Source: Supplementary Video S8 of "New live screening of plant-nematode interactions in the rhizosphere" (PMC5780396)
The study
The authors grow plants with free-living nematodes, extracted as mixed assemblages from local field soil, in chambers of transparent soil (Nafion particles in a liquid of matching refractive index). They develop light-sheet biospeckle imaging to locate nematodes and confocal microscopy to view them closely.

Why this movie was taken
It is one of the confocal time-lapse examples of live nematodes around plant roots, here tobacco roots in transparent soil with Percoll (a silica colloid) as the matching liquid. No chemical treatment is mentioned. The nematode species is not stated. The frames show a greyscale image with a sparse green signal; the supplement does not say what green reports in this movie. Single panel, 281 frames, 512 x 512 pixels; scale bar 100 µm. Frame interval and total duration are not given.

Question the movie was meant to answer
What does a nematode do near a root in soil-like conditions, and can its behaviour be followed at this resolution?

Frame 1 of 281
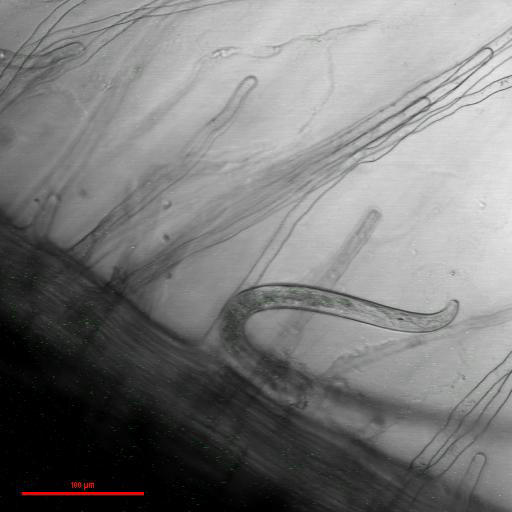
A tobacco root and a free-living soil nematode share the rhizosphere here, the zone where root exudates feed the microbes that many such nematodes eat. The root's epidermal cells have extended tubular hairs into the Percoll-filled pore space, increasing the surface for absorption and anchorage. Several rounded hair tips are visible, and one short hair beside the worm has granular contents.

The nematode, about 20 µm wide, is a pressurised tube within a flexible cuticle. In nematodes generally, longitudinal muscles work against this hydrostatic skeleton to bend the body dorsoventrally, and root hairs or particles can give it something to push on. Here the worm is folded in a tight hook with one end curled in open space. About 250–300 µm of body is readable as far as the debris at the root surface; a blurred limb, probably the rest of the worm, continues along the root and out of view, so the other end is not seen.

Granular material, probably intestine, fills the mid-body, while the free end is clearer and holds a small dark spot. That could be the pharyngeal region, but the blunt, hooked tip could also be a tail, so head and tail remain unsettled. The weak green signal along the gut may be autofluorescence, which intestinal granules show in all six nematode species examined in one study (PMC12610399), or ingested material.

The movie asks whether the worm explores, feeds or just passes through. One still pose cannot show movement, and contact with the root is not evidence of feeding.

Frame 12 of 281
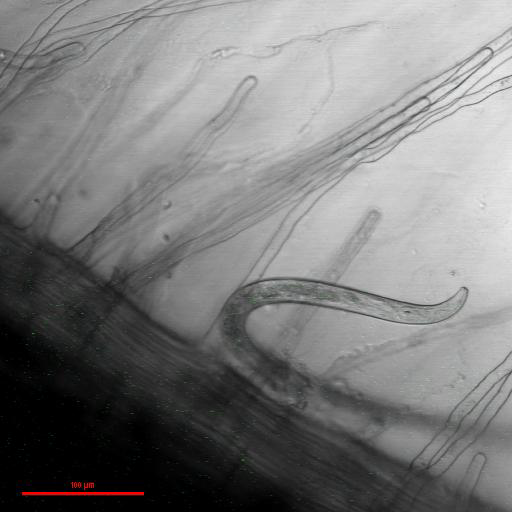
The nematode is alive and moving slowly at both sides of its root-side bend. The free end opens its hook and swings away from the root by roughly 10–15 µm, a little over half a body width, and the limb behind it lifts about 5 µm. The blurred limb along the root settles 3–5 µm closer to the root within the first few frames. The root hairs that can be followed hold their positions, so this is the worm's own movement rather than drift.

The dark internal spot and the gut granules move together, lifting with the limb and also shifting about 4 µm tipward. The worm is therefore probably sliding slightly through its bend as it reposes, although no bending wave travels along the body. The body-wall muscles inside the terminal curve are probably relaxing while those on the opposite side shorten; elastic recoil of the cuticle and pressurised body could also help open it.

The spot moves with the body, so it is probably an anatomical landmark. The tip now looks more tapered, but head and tail remain unsettled, and searching or feeding cannot be inferred.

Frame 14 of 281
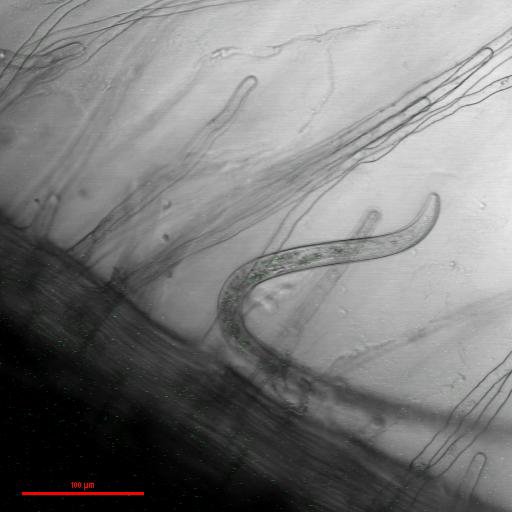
The worm now makes a large active sweep, using the bend beside the root as a hinge. Its free limb swings away from the root and carries the tip about 80 µm in two frames, in two roughly equal steps of 40 µm, against 10–15 µm over the previous eleven. The bend opens as the limb lifts, and the blurred limb along the root moves outward only about 4 µm. Probably the muscles on the outside of the bend are shortening as those inside relax, with contact or adhesion at the root taking the reaction force.

The body does not visibly slide through the bend, so this is repositioning rather than crawling. The terminal curve persists, bent opposite to the hinge, so the worm controls the two regions somewhat independently.

The sweep moves the plant as well. A long hair that emerges from beneath the root-side limb, and over which the free end had been lying, shifts outward about 5 µm in the same two frames while hairs elsewhere stay still. It is probably springing back as the worm's weight or contact leaves it, or being carried by the limb at its base; dragged fluid could contribute. The short hair is crossed without deflecting, so the limb probably passes it at another depth. The sweep could be exploration or the start of an undulation.

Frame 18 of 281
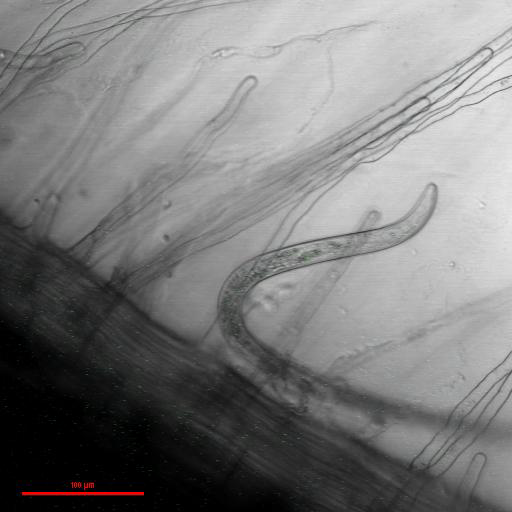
The nematode finishes its sweep and settles into an S-shaped posture, the root-side bend now balanced by the opposite curve near its free end. The tip moves only another 6 µm or so in the first frame step, then 2–3 µm over the next three, against about 40 µm per frame during the sweep. The limb lifts by a similar few micrometres while the bend at the root holds, so the body still pivots without advancing.

Stopping is probably a balance between opposing body-wall muscles, but a relaxed worm could also rest where cuticle stiffness and internal pressure balance. The pause gives no support yet to the sweep being the start of continuous undulation; a stepwise reorientation fits these frames better, though with unknown frame timing a brief halt proves little.

Granular gut contents keep their order and spacing, so no gut transport shows, and no feeding movement is visible at the free end.

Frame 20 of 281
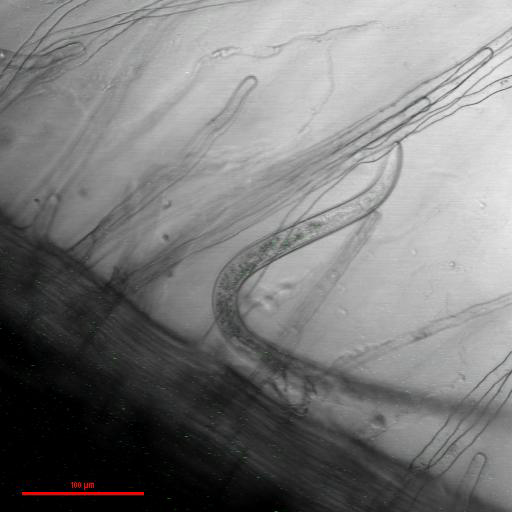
The nematode breaks its pause with a second rapid sweep away from the root, and the hidden part of its body moves first. In the first frame step the blurred limb along the root swings outward by about 7–10 µm, more the farther it lies from the bend, while the tip barely moves. In the next step that limb shifts only another 3 µm and the tip travels about 40–45 µm, ending alongside the root-hair bundle with the terminal curve kept. This order suggests that muscles beyond the bend help start or load the swing, with stronger contraction on the outside of the bend then throwing the free limb over. It supports stepwise reorientation over a steady undulation.

The tip-to-bend length and the spacing of the gut granules are about the same, so the worm pivots without clearly crawling forward.

The tip overlaps the outer hair of the bundle without displacing it, so touch there is possible but unproven. The long hair beneath the root-side limb does respond: it comes into sharp focus and shifts back about 3 µm toward the root during the swing, while hairs elsewhere keep their focus and place. The worm is therefore probably nudging that hair in depth. Neither probing nor feeding is visible.

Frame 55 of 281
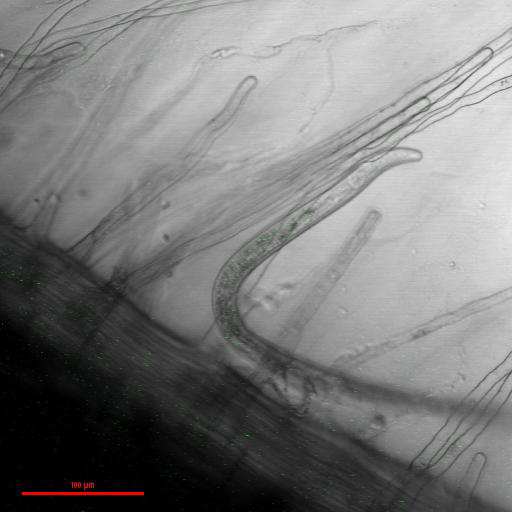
The nematode reverses its terminal curve while keeping the root-side bend in place, changing from a large swing to finer steering of its free end. The tip barely moves at first as the curve unfolds, turns outward most quickly between about frames 32 and 37, then slows, ending roughly 20 µm from its starting point. The limb behind it straightens and lies closer to the root-hair bundle. Probably the dorsal and ventral muscles near the tip have exchanged contraction and relaxation independently of those at the main bend.

The new bend could be the start of a body wave, but it has not travelled to the hinge, so this is still not crawling. A rounded structure about 55 µm behind the tip, ahead of the granular gut, resembles a pharyngeal bulb and makes this end more likely the head, though not certainly. A head testing directions would fit exploration. The bundle hairs do not yield, but the long hair beneath the root-side limb creeps outward by about 3 µm, with a small step as the tip turns, so the worm is still probably loading it. No pumping or gut transport can be followed, so feeding remains unproven.

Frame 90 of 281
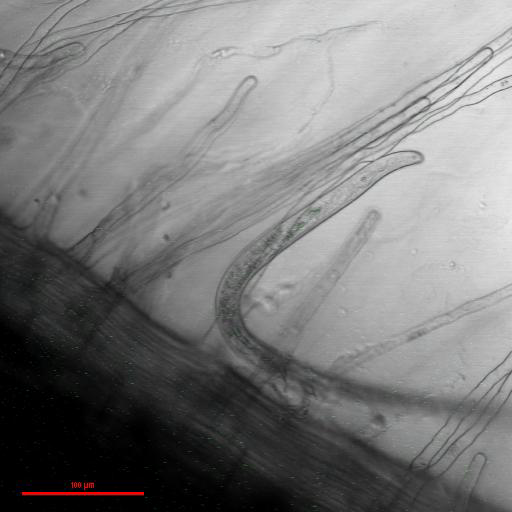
The nematode largely holds its posture, with the root-side bend and outward-turned tip both kept. The tip and the outside of the bend each shift only about 3 µm, so the rapid steering has given way to a long pause. This again fits stepwise reorientation, and the tip's curve still does not travel back as a crawling wave. Balanced muscle tone or passive support from the hairs and root could hold this shape.

The pause is not complete. The rounded structure and the foremost gut granules both drift about 4–5 µm tipward, keeping their spacing, so the body is probably creeping very slowly through its bend rather than moving gut contents.

The same drift brings another plane of the worm into focus. The rounded outline fades by about frame 73 while a compact dark spot sharpens at its centre, roughly 50 µm behind the tip; nearby hairs change little, so the worm probably rolled or tilted slightly. A bulb with a dark centre ahead of the gut fits a pharyngeal median bulb and its valve plates, as described in many soil nematodes (PMC11206008), and makes this end probably the head. It may be the same landmark as the dark spot seen at the start. A paler streak among the gut granules may be the gut lumen. No pumping is visible.

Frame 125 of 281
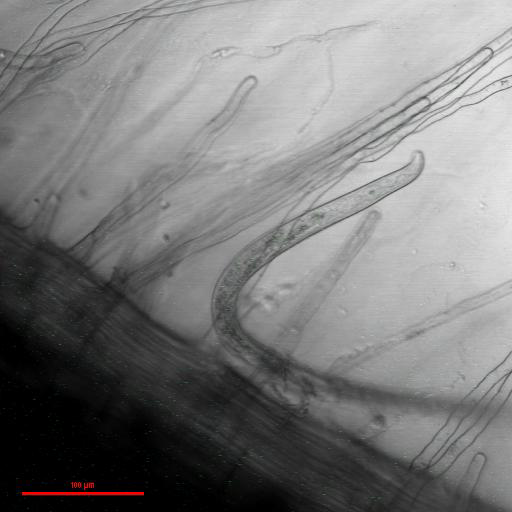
The nematode ends its pause by reversing its terminal curve again, restoring the S-shape in which the tip bends against the root-side hinge. Its posture holds until about frame 102. The tip then straightens and has begun to turn toward the root-hair bundle by frame 113, and the turn sharpens more slowly afterwards. The limb behind moves the other way, about 13 µm away from the bundle, and the lower part of the root-side bend bulges a few micrometres toward the root, so the tip itself ends only a few micrometres from where it started. Probably the opposing muscles near the tip have exchanged contraction and relaxation while those behind increase the main bend's reach along the body.

The compact spot stays about 50 µm behind the tip and keeps its spacing from the foremost gut granules, so the body pivots without measurable shortening or gut transport. Bending the end both ways fits a searching head, although a tail could also flex. The bundle hairs stay undisturbed, while the long hair beneath the root-side limb drifts outward about 2 µm as the bend tightens, probably pushed by the body above its base. Neither crawling nor feeding is evident.

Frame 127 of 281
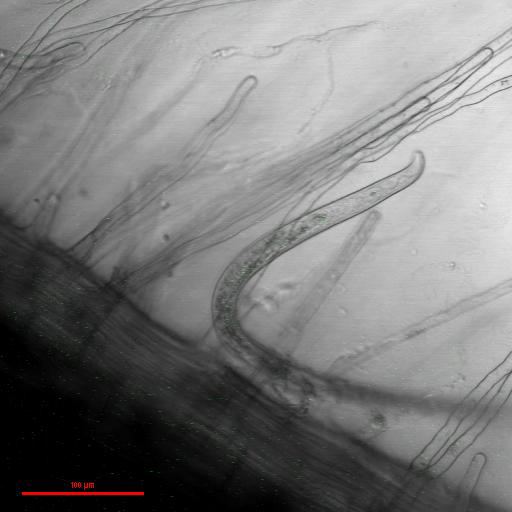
The nematode holds its S-shaped posture, so the turning of its tip has given way to another hold. The tip and root-side bend stay within about a micrometre of their positions, and the hairs hardly move. Body-wall muscles on opposite sides are probably balanced, though passive stiffness could also keep this shape. Two frames are too few to call it a lasting pause.

The compact spot and the foremost gut granules both move by only 1–2 µm, in the same direction and mainly sideways, so the limb is sagging very slightly away from the bundle and the gut is not sliding inside the body wall. Fine curved outlines become clearer in the tip region, probably through a slight body roll or focus change. They do not resolve a mouth or pharynx, so the head remains probable rather than proven, and feeding stays undecided.

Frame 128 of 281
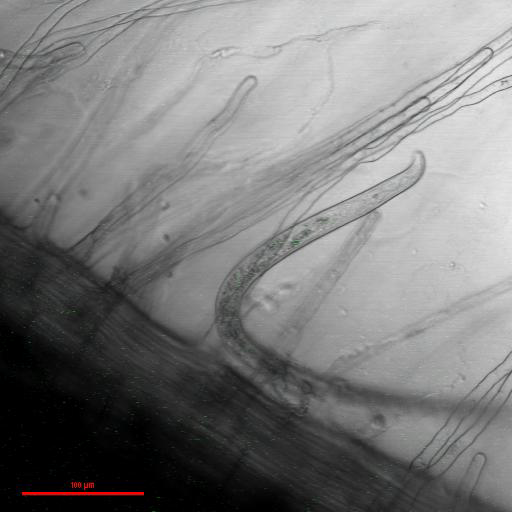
The nematode starts to come out of its hold with a small shift of its middle rather than its end. The outer edge of the root-side bend moves about 3 µm away from the root, and the limb shifts about 2–3 µm toward the short root hair, now lapping over the hair's tip. The worm's tip stays within about a micrometre and the other hairs do not move, so the body is bowing between two nearly fixed ends. Probably the muscles around the hinge are changing tone ahead of a larger movement, but one small step could also be a brief adjustment.

The compact spot and foremost gut granules move with the limb by similar amounts, which gives no support to gut transport. The fine outlines near the tip fade again, which favours a slight roll or focus change as the reason they appeared. The short hair does not visibly yield, so contact remains unproven.

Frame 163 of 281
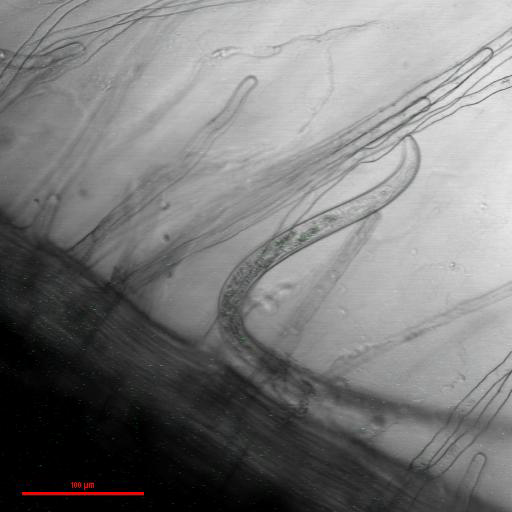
The nematode follows its small bowing with a slow, steady reach, carrying its tip about 17 µm to the edge of the root-hair bundle, with no rapid sweep. The sharp terminal hook becomes a broader curve that starts farther back along the limb. Probably muscle contraction on the bundle-facing side is spreading away from the tip, the first hint here of a bend travelling along the body, though it has not reached the root-side hinge.

The compact spot and the foremost gut granules both shift about 7 µm tipward while the hinge moves only 2–3 µm, and from about frame 142 the blurred limb along the root settles closer to it, by about 3 µm near the bend and 10 µm farther along. Because the two landmarks move together, the worm is probably creeping slightly through its bend, although local stretch or roll could contribute. Such slow motion fits careful positioning in a confined pore space.

The tip meets the outer hair in projection, but that hair does not yield, so contact there is not established. The long hair beneath the root-side limb drifts 2–3 µm toward the root as the limb settles, which fits the two touching. Feeding is not visible.

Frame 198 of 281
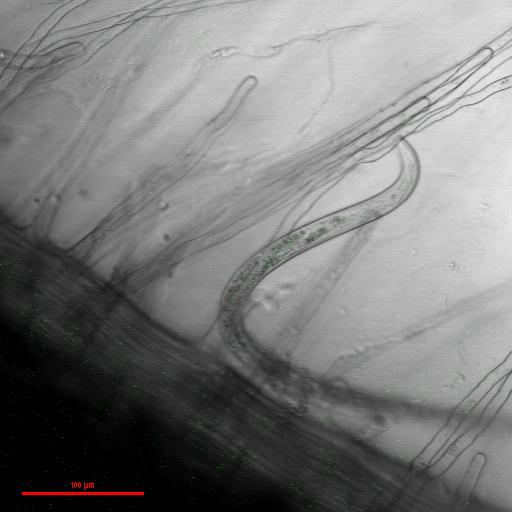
The nematode now creeps forward along its own curve, the clearest sign so far of crawling rather than pivoting. The compact spot behind the tip and the foremost gut granules both advance about 8 µm tipward, almost all by frame 181, while the root-side bend stays in place. Because the two landmarks keep their spacing, this fits the body sliding as a unit through a fixed bend better than gut transport. Probably muscle contraction is shifting backward relative to the body as it advances, though slight stretching nearer the hinge remains possible.

The tip curls about 6 µm farther round along the outer hair and the limb bows over the short hair's end; then the worm holds its new posture. The hairs could guide or brace it, but none near the tip clearly bends, so contact there is unproven. Tip-first movement adds to the case for a head, although nematodes can also reverse, and no feeding is visible.

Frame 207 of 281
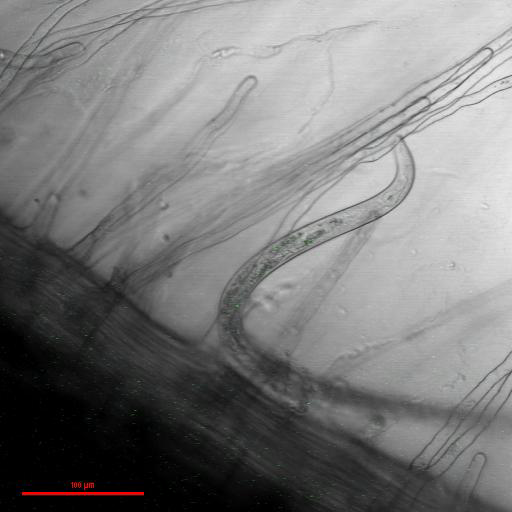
The nematode stops advancing and eases back slightly, drawing in its terminal curve while the tip stays at the outer root hair. The outside of that curve moves steadily inward by about 4 µm, the tip shifts only about 2 µm and the root-side bend holds. A flatter arc between nearly fixed ends contains less body, and the foremost gut granules slip about 2–3 µm away from the tip, so the worm is probably sliding back a little along its own path, undoing part of its recent creep. Muscle relaxation on the hair-facing side of the curve, or slight longitudinal shortening, could also do this. At this size, a small roll may contribute to the granule shift.

A tip that stays put while the body behind it moves could be resting against the hair, but the hair does not yield, so contact remains unproven. The granules keep their order, giving no sign of gut transport, and no feeding movement is visible.

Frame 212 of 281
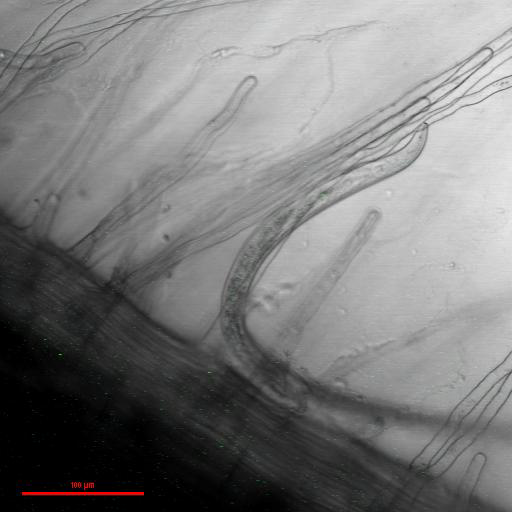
The nematode first draws itself back, then makes another rapid sweep away from the root. Over two frames the compact spot and the foremost gut granules slide together about 8 µm toward the bend while the tip holds at the outer hair and the hidden limb shifts outward by 1–4 µm, so the body is being pulled back through its bend and the terminal curve is drawn in. In the next frame step that curve unfolds, the free limb swings about 25 µm onto the root-hair bundle and the tip shifts a similar distance along it. The hidden limb swings the other way, about 4–7 µm toward the root, so both sides of the bend take part.

The nearly straight limb pauses for a frame before the end bends back toward the hairs and the hidden limb settles a little further. Probably the hair-facing muscles near the tip relax while those outside the root-side bend shorten, then the tip muscles contract again.

The bend stays within about 4 µm, so the sweep itself is mainly pivoting. The long hair beneath the root-side limb jumps about 5 µm toward the root and goes further out of focus in the very step of the sweep, good evidence that the worm moves it, by contact or by dragging the medium. The short hair, now uncovered, stands where it was, and the bundle hairs do not yield. Overlap blurs the granules after the sweep, and no feeding is visible.

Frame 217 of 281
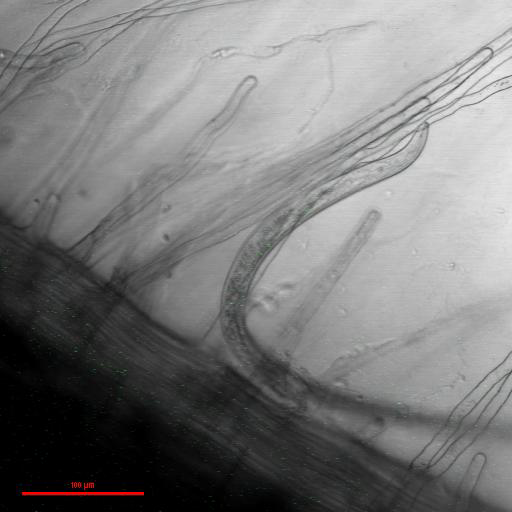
The nematode holds the posture it reached after its last sweep, its limb lying along the root-hair bundle and its tip curled back against the outer hair. The tip, compact spot, root-side bend and hidden limb stay within about 1–2 µm. The terminal curve deepens very slightly at most, so the re-curling has essentially finished. Sweep-then-hold has now recurred several times, which again fits stepwise repositioning, though five frames cannot show how long this hold will last.

Balanced tone in opposing body-wall muscles could maintain the S-shape. The worm could also be resting passively against the hairs, which would save effort; the bundle hairs show no load, but the long hair beneath the root-side limb keeps its displaced position.

The foremost gut granules are readable again and keep their spacing from the compact spot, so there is no sign of creeping or gut transport during this hold. No feeding movement is visible at the tip, which remains probably, not certainly, the head.

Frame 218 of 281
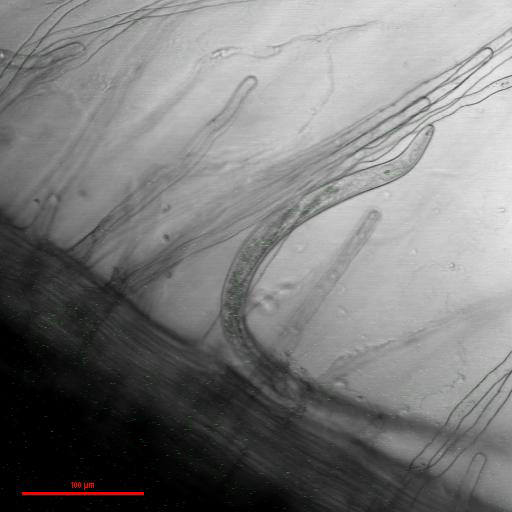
The nematode breaks its hold with a movement on both sides of its bend. The blurred limb along the root swings toward the root surface in one frame step, by about 4 µm near the bend and 9 µm or more farther along, narrowing the gap between them. At the other end, the tip and terminal curve shift outward about 5 µm, easing the tip off the outer hair. The root-side bend barely changes.

The compact spot and the foremost gut granules both move about 5–6 µm tipward in the same step. Motion on both sides of a held bend, with internal landmarks advancing together, suggests that muscles beyond the hinge are contracting and pushing the body forward through it. A small pivot of the free end could also account for part of the shift.

The limb looks clearer and the compact spot darker, so a slight roll or depth change probably contributes. A small dark mark now shows just inside the tip. The hairs in front of the hidden limb stay still, and the outer hair does not spring back as the tip leaves, which gives no support to firm bracing there.

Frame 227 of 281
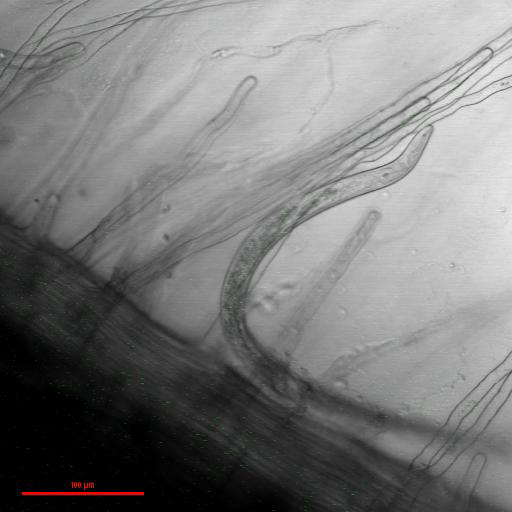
The nematode holds its S-shaped posture again after shifting the hidden part of its body. The tip, root-side bend, blurred limb along the root and compact spot all stay within about 1–2 µm. The short tipward slide of the previous step is therefore neither continued nor undone; the worm moves one small stroke and stops, rather than beginning a crawling cycle. Balanced muscle tone, or passive stiffness with the hidden part settled against or near the root, could hold the shape.

The terminal curve looks slightly more angular at the end, and the compact spot and the tiny dark mark just behind the tip lose some contrast. A slight roll or focus change could explain this, and the mark does not yet resolve a mouth. The foremost gut granules keep their spacing from the spot, so no gut transport or feeding is evident.

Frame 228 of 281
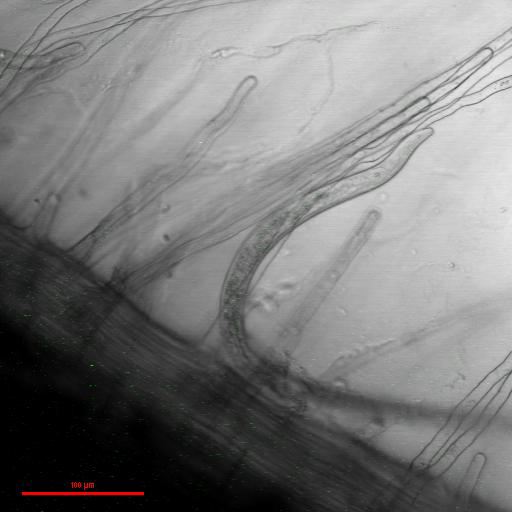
The nematode ends its hold by moving both ends at once, largely undoing what it did at frame 218. In one frame step, the hidden limb swings away from the root, about 7 µm near the bend and roughly 15 µm farther along, reopening the gap. The hairs it crosses do not yield, so it probably passes at another depth.

Meanwhile, the free end flattens its curve toward the hair bundle. The compact spot and the foremost gut granules both slip about 7 µm toward the bend while the tip moves only about 4 µm and turns slightly outward. A flatter arc holds less body, so the worm is probably being drawn back through the bend, although local straightening or roll could contribute.

Limb swings toward and away from the root have now accompanied opposite slides of the body: outward with slipping back here and before the sweep near frame 210, inward with advance at frame 218. Muscles beyond the bend probably help position the free end, but these single strokes are not a crawling cycle, and no feeding is visible.

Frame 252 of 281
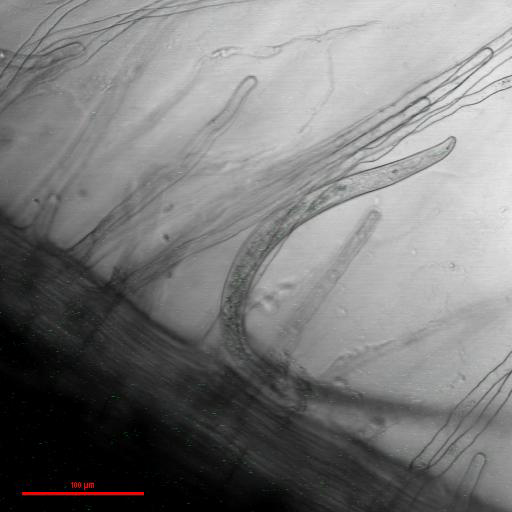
The nematode breaks a long hold with a sudden tip-first advance, then reaches further in smaller steps. Posture holds until frame 240. In the next single frame step the tip leaves the hair bundle, turns outward and moves almost 20 µm, while the compact spot and foremost gut granules both advance about 8 µm. After a few still frames the body slides on by a similar amount between frames 244 and 248 as the tip turns back toward the hairs and the limb straightens; it then settles about 20 µm beyond its start. The landmarks keep similar spacing past a held root-side bend, so this is body sliding rather than gut transport, and it more than makes up for the recent slip back.

The hidden limb moves only 2–4 µm, outward and back, and the long hair beneath it shifts about 2 µm and returns at the same time, again as if the body pushes it. Muscles beyond the hinge probably drive the advance, though no travelling wave is visible. Alternating contraction of opposing muscles near the tip would turn it.

A fine axial line now runs back from the tip to a small dark knob about 11 µm behind it. It could be a narrow mouth tube or a short stylet, the feeding spear of fungus- or root-hair-feeding groups. Ahead of a bulb-like structure, it makes this end very probably the head. The uncovered bundle hairs do not spring back, and no feeding is visible.

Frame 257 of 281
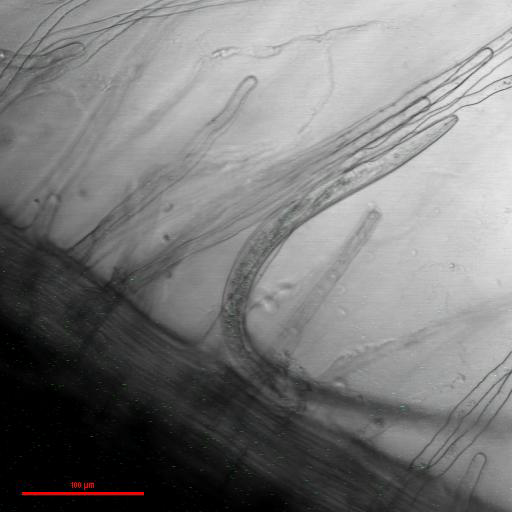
The nematode makes a small forward stroke and then another rapid sweep, flattening its S-shape by swinging its limb onto the root-hair bundle. At frame 253 the hidden limb swings 3–7 µm toward the root while the compact spot and gut granules slide about 4 µm tipward, the pairing seen at frame 218; over the next three frames the limb eases partly back and the free end is nearly still. In the last frame step the free limb moves roughly 15 µm away from the root, the hooked tip unfolds and travels about 17 µm, and the root-side bend stays put. Probably the hair-facing muscles near the tip relax while those farther back on the same side shorten. That shift of activity away from the tip could be part of a wave, but no bend is seen reaching the hinge.

During the sweep the compact spot travels with the limb and the foremost gut granules shift only about 5 µm, mainly sideways, so this is mostly pivoting rather than renewed creep. The spot and the mark inside the tip both lose contrast, favouring a slight roll or depth change, so the mark's identity as mouth tube or stylet stays open. The bundle hairs do not clearly yield, and no feeding is visible.

